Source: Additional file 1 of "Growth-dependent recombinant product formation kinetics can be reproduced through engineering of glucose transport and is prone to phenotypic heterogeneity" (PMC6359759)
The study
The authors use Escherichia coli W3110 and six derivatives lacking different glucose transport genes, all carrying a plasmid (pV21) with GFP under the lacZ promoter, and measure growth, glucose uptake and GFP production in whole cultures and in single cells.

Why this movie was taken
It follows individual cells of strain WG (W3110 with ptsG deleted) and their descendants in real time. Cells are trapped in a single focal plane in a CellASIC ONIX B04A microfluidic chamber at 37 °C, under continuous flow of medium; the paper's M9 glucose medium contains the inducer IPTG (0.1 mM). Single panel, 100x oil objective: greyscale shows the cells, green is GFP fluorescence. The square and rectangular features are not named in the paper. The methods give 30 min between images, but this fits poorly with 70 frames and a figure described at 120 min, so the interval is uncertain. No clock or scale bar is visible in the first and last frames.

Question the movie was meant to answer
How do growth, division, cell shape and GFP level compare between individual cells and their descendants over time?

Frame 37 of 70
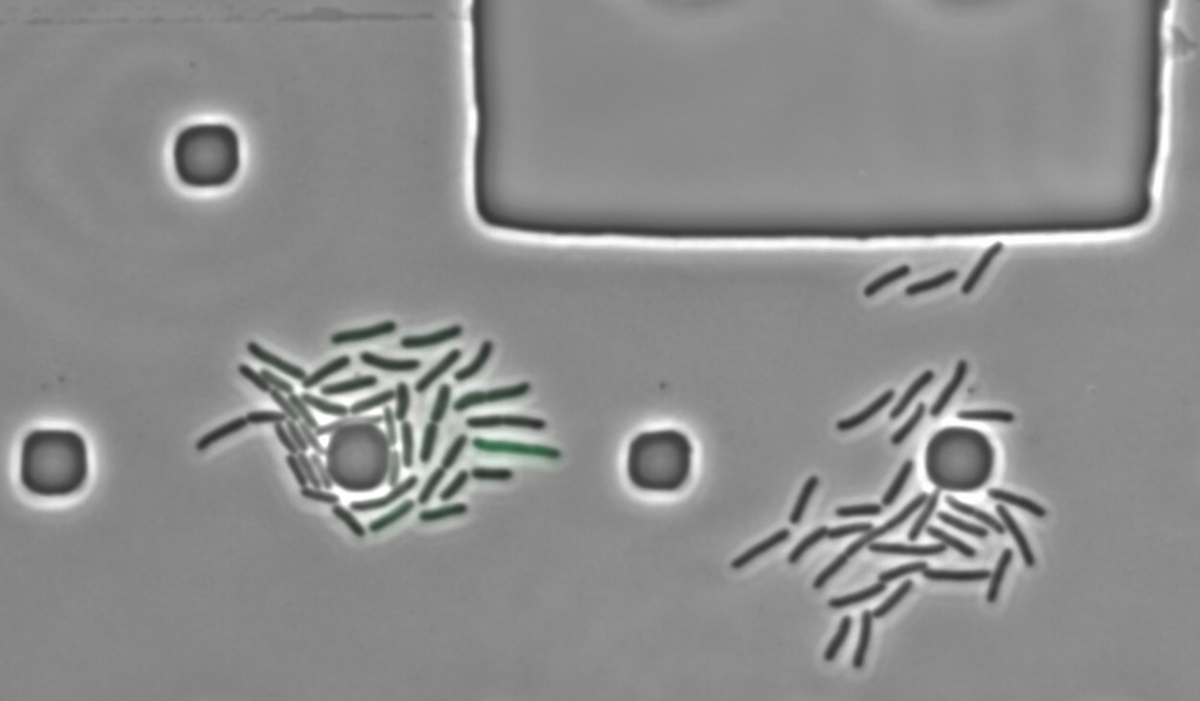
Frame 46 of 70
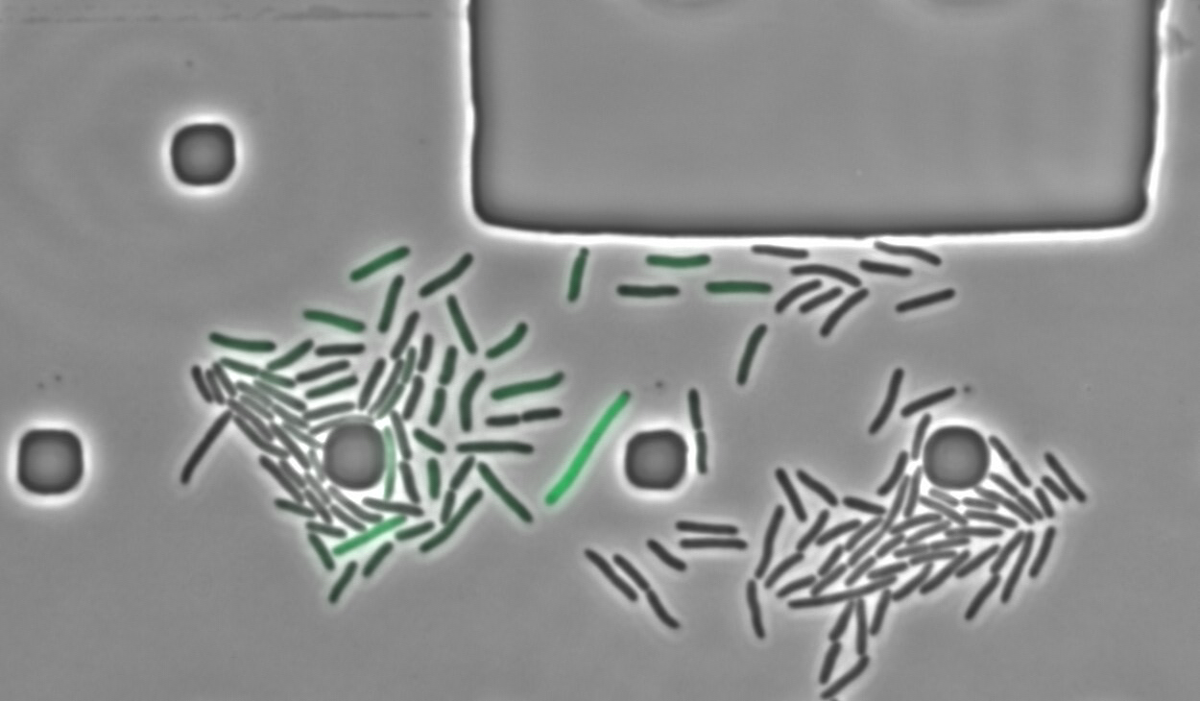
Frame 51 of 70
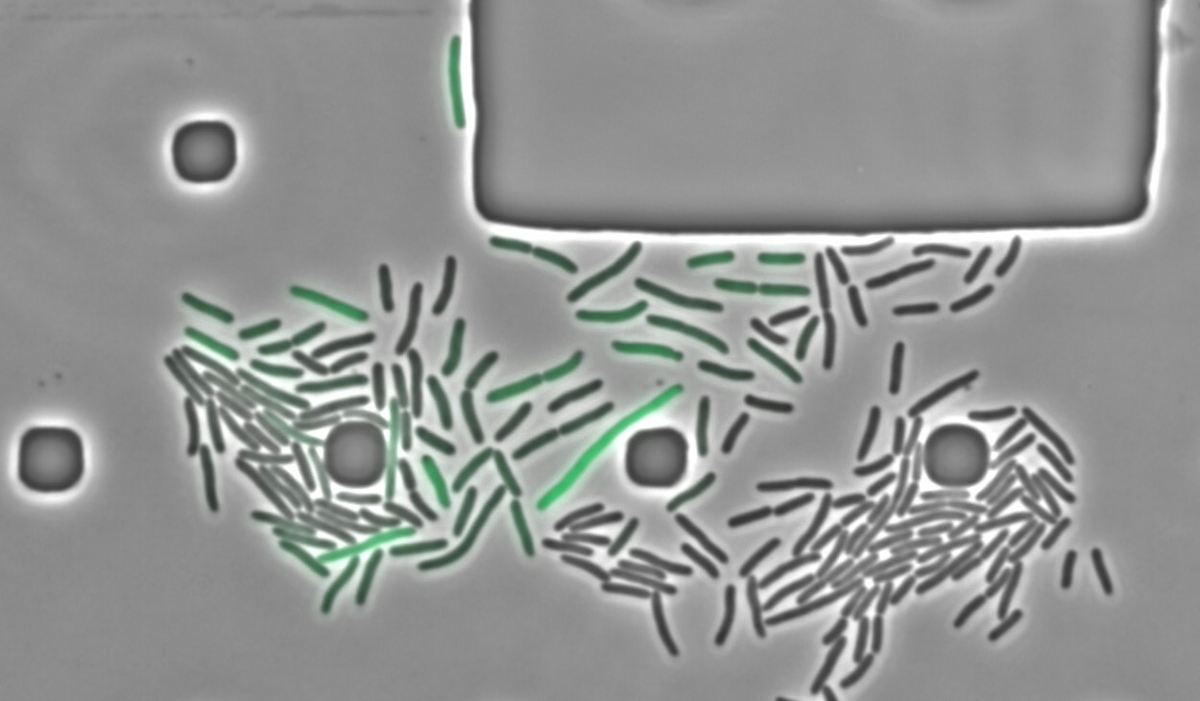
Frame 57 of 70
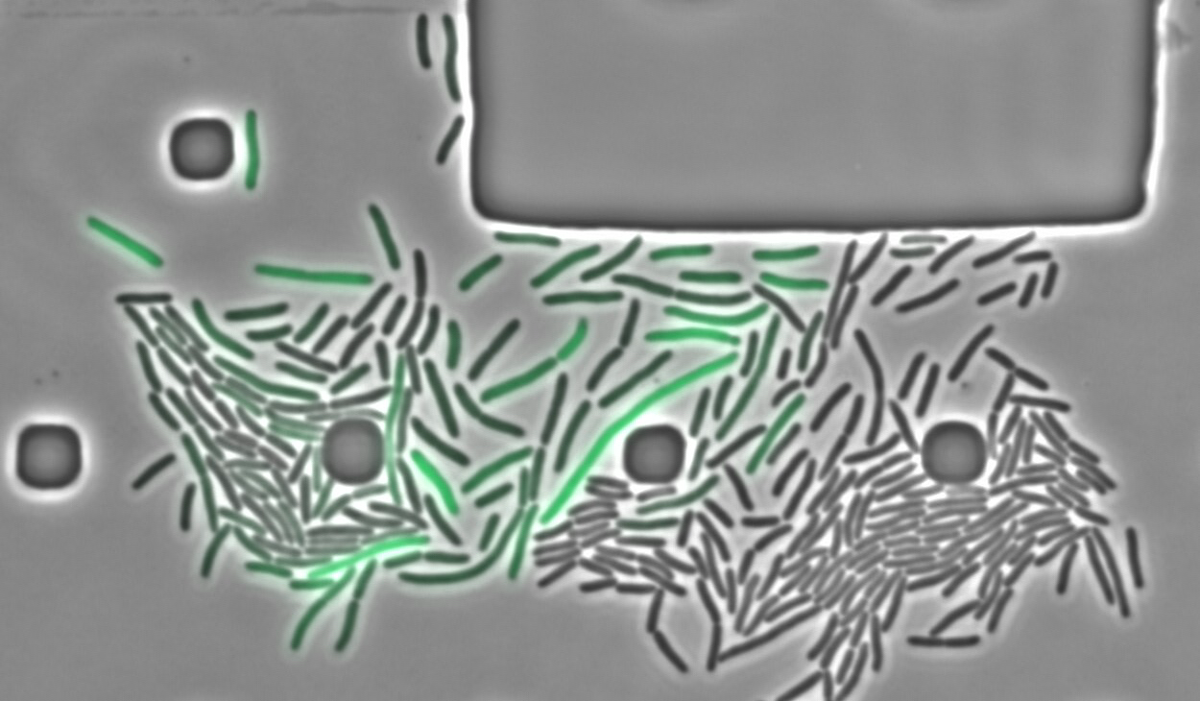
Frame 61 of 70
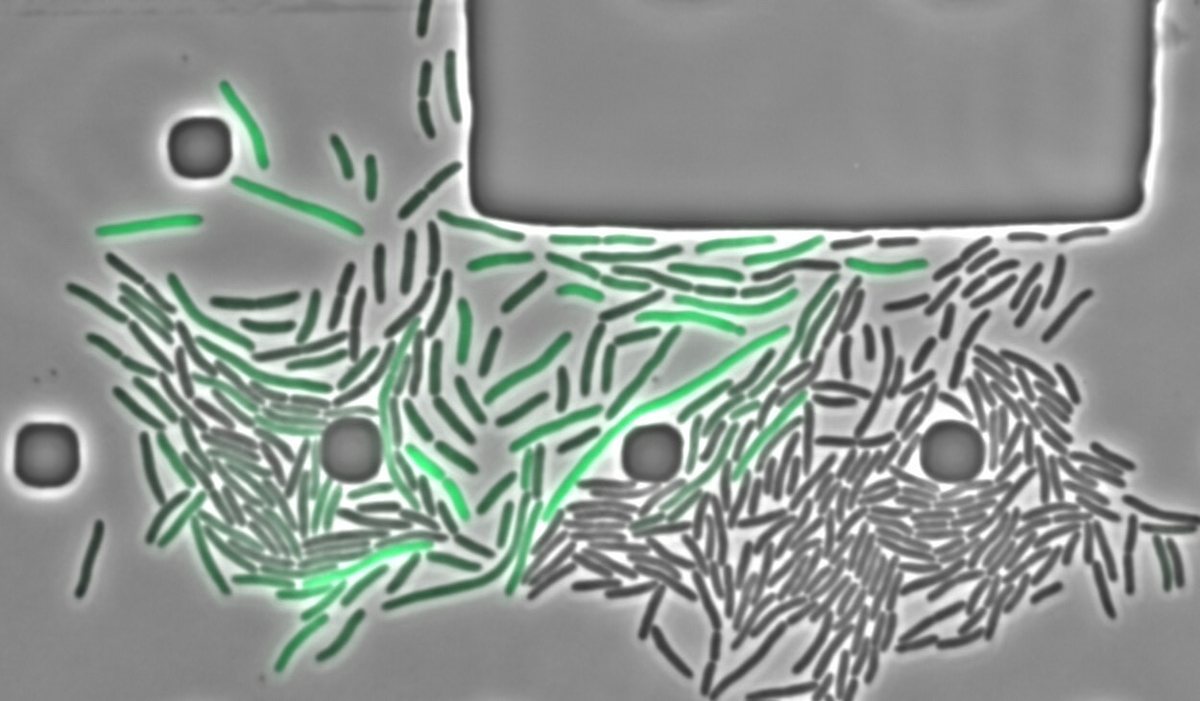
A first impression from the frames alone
The brightest cells elongate slowly and divide late or not at all, but one very bright rod divides at ordinary length. Frames: a rod that is dim and short at frame 31 brightens, then becomes a filament with no visible septum to the end. Other strongly positive rods lengthen slowly, including three in open medium, so crowding is not sufficient. A similarly bright short rod still constricts and divides around frames 59–63 after a stretched cycle. Known: costly plasmid expression can slow growth, and the SOS response can block septation. Inference: two effects may be mixed here. Slow elongation goes with GFP generally, while division block is a separate state found in only some bright cells.

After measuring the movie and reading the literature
Overproducing bacteria tend to slow; division fate varies
In one movie, bacteria that fill up with green protein tended to lengthen more slowly late on (19 of 26 brightening cells slowed), but brightness alone did not set their fate: one very bright short cell divided late and one only moderately green cell grew into a long filament.

No reporter, control plasmid or second movie exists, so causes cannot be tested here; what follows is what one field shows. One founding cell gives a lineage that switches on plasmid GFP, the other a mostly dark lineage. The first reader proposed that slow elongation goes with GFP generally, while division block is a separate state in some bright cells.

'Generally' is too wide. The relation is clear only late in the movie and in uncrowded cells: median rate falls from 0.089 per frame (GFP 4-15, n=11) to 0.053 (GFP >40, n=16; rho -0.50, n=49) [18]. Earlier open cells show no significant relation, middle-density cells none, crowded cells a positive one, and four dark open cells are equally slow [18]. Pooled, nothing is seen [17]. Among cells that brighten, 19 of 26 slow (p=0.003) and 7 do not; against dim controls the difference is marginal (p=0.053) [25]. The brighter sister is slower in 22 of 30 pairs with small or larger differences, but only 9 of 14 and 4 of 7 at large differences [23].

In the longest filament the rate drops from 0.069-0.079 to 0.047-0.059 after brightening begins; in the short bright rod it drops from 0.082 to 0.042 [30]. Early growth does not predict GFP gain in 63 cells, and neither does late growth [25]. An expression cost is the likeliest reading (0.65), not a demonstrated one.

Division fate is looser. The filament shows no septum to the end [22,24]. The bright rod divides at 90-95 px after 17 frames, near the 90th-95th percentile for dim cells but ordinary for bright dividers [3,19,30]. One moderately green filament reaches about 346 px at near-normal rate, with a tracking gap [23,30]. Against full separation, division length rises with GFP (rho 0.45, 206 divisions) and 13 of 16 longest objects at the end are bright [30]. So GFP level matters but is not the sole determinant in these two cells. SOS is untested.

The bright rod's daughters part ways: one stays at 48-47 px while GFP rises, the other grows to 82 px while GFP dilutes [21,23]. One other bright rod in open space is arrested [25,31]. These are one pair and one cell.

The paper already reports from this movie that GFP goes with filamentation and that filaments can divide [35], illustrated in Fig 6 [7]; it gives no growth rates in the parts read. PMC4985164 already describes growing non-dividing filaments, dormant cells and slowly dividing producers [34]. This is a quantified new case of a known kind.

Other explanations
1. Slow growth makes cells bright through less dilution. For: the correlation. Against: early rate does not predict GFP gain (n=63), and slow crowded dark cells stay dark [18,25]. The synthesis estimate also disagrees but is partly circular. About 0.15 as main cause.

2. Crowding or nutrient shortage. For: crowded dark cells are slow (0.056, n=125), and even 4 open dark cells are slow late (0.058) [18]. Against: within the open class bright cells are slower than faint ones. It confounds pooled tests; about 0.15 for the bright open cells.

3. GFP overpacking alone blocks division (the paper's suggestion). For: division length rises with GFP, 13 of 16 longest objects are bright [30]. Against: one moderate filament and one bright divider [23,30]. About 0.2 as sole cause.

4. Uneven plasmid content or loss at division. For: one diverging sister pair [23]. Against: no plasmid marker. About 0.2, untested.

5. Light damage in GFP-bright cells. The dark colony divides normally, but bright cells could be more sensitive. About 0.1, untested.

6. Segmentation, clipping, display gain. Lengths come from the red channel and key cells were checked by eye. Under 0.05 for the named cells; higher for unchecked long objects in crowds.

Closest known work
PMC6359759 (source, opened): same movie; GFP goes with filamentation and filaments can divide [4,35].

PMC4985164 (nearest other paper, opened): E. coli expression systems in microfluidics. lacY+ IPTG induction is heterogeneous with very high growth impairment; its Fig 6 legend lists filaments that grow but do not divide, dormant cells, high producers, and slowly dividing producers overgrown by non-producers [29,34]. It differs in strain and T7 system, gives growth rates per colony, and does not describe its dormant cells as bright.

Left as new: per-cell rates and division lengths against GFP in this strain, one moderate filament, and the diverging daughters of one bright rod.

Openings seen in search only, not opened: PMC7137236 (growth inhibition by recombinant production) [14]; PMC10981312 (burden review) [16]; PMC10899753 (plasmid loss with filamentation and SOS in a toxin-antitoxin system) [15].

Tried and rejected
First segmentation threshold missed most cells [5]; overlap-only linking lost moving edge cells [17] and was replaced [18]. Pooled GFP versus rate: nothing (rho 0.08) [17]. Open cells before the late frames: not significant; crowded late cells: positive relation [18]. Early or late growth against GFP gain: none [25]. Large-difference sister pairs: not significant [23]. A third slow cell (f47-66, 44-54 px, GFP 25-32) was not counted as firm: moderately bright and touching neighbours [25,26]. A crowded bright arrested track (f64-70) and 7 dim arrested tracks, in or near packed areas, were not taken as biology [25].

